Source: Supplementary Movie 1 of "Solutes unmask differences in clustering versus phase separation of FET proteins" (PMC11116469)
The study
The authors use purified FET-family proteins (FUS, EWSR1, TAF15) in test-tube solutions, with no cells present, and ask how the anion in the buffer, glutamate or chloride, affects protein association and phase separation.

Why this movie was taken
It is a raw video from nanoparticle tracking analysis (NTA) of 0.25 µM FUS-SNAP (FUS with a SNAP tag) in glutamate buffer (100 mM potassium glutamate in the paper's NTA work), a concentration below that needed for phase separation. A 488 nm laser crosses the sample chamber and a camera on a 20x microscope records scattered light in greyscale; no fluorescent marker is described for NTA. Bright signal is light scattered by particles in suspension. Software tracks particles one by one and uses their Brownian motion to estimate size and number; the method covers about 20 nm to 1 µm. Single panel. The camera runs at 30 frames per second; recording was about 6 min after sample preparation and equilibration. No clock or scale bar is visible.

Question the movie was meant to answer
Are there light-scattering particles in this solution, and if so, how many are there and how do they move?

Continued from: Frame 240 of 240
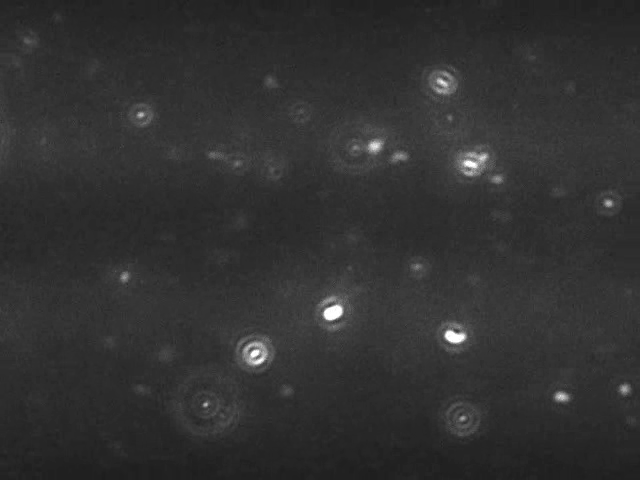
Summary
In this cell-free solution, FUS-SNAP probably exists partly as single molecules too small to see and partly as assemblies of many molecules that scatter the laser. In other work, contacts between FUS's tyrosine-rich and arginine-rich regions drive association (PMC5927716), and FET clusters below the phase-separation threshold are strongly promoted by potassium glutamate and inhibited by higher KCl (PMC12673092). Discrete scatterers are present from the start (0 s) to the end (8 s) and vary widely in brightness, through size, depth or both.

The liquid carries most of them across about 33-50% of the field each second. Random collisions add independent steps, seen by 2 s as neighbours moving together and apart across the flow. From 3 s some particles lag, and tracks over 5.8-6.7 s make depth-dependent flow likely. At 3-4 s two overlapping particles pass and separate. At about 4.7 s the brightest scatterer arrives, flickers and is carried out by about 6.6 s. Arrivals and departures reflect transport; no growth, dissolution or fusion is demonstrated.

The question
The movie answers this partly. Light-scattering particles are clearly present and numerous: about 20-45 clear ones per frame, with fainter ones besides. The number roughly doubles over the first 3 s as a denser patch flows in, then falls. A concentration needs the observed volume and counts over many frames.

They move by shared drift plus true Brownian motion: mean-square displacement across the flow rises in proportion to time from 0.03 to 0.5 s. Over one second particles spread by about 4% of the field width across the flow but 7% along it; diffusion has no preferred direction, so the excess is unequal flow. Subtracting one average drift could therefore mistake flow differences for diffusion and make particles seem too small. Sizes cannot be read by eye.

The companion recording at 0.5 µM shows about twice as many clear particles, as expected if they come from the protein, but it is one recording with a brighter background. Neither movie shows that the particles contain FUS or that glutamate causes them; protein-free glutamate buffer and matched chloride samples are needed.

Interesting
1. The brightest scatterer fluctuates by about 40% from frame to frame (frames 144-197), against about 10% for other bright particles. Tumbling of an irregular assembly seems less likely than it looks: its core keeps one tilt throughout, and rotation of a compact particle a few hundred nanometres across would probably be averaged within a frame. Depth changes, or interference among several scatterers in a loose cluster, are alternatives. Confidence in any one cause is low. Faster imaging, depolarised light scattering and electron microscopy could test it.

2. Brightness does not predict size here: across about 130 tracks, bright and dim particles jostle equally, so place in the beam probably matters more. The brightest scatterer is a possible exception, with squared steps about half those of other bright particles, suggesting about twice the hydrodynamic size. Confidence is moderate for the first point and low for the second, which rests on one track; it could also be dust. SNAP-dye fluorescence NTA, buffer controls and a concentration series could test this.

3. Resolved encounters mostly end in separation (frames 91-121, and two dim particles that blur together at frame 145 and appear as two again by 153-154), suggesting that assemblies rarely stick over seconds. Confidence is low, because many encounters are projections at different depths and the final crowded group is unresolved. Mixing two SNAP-dye-labelled populations and measuring colocalisation over minutes to hours would test merging or exchange.

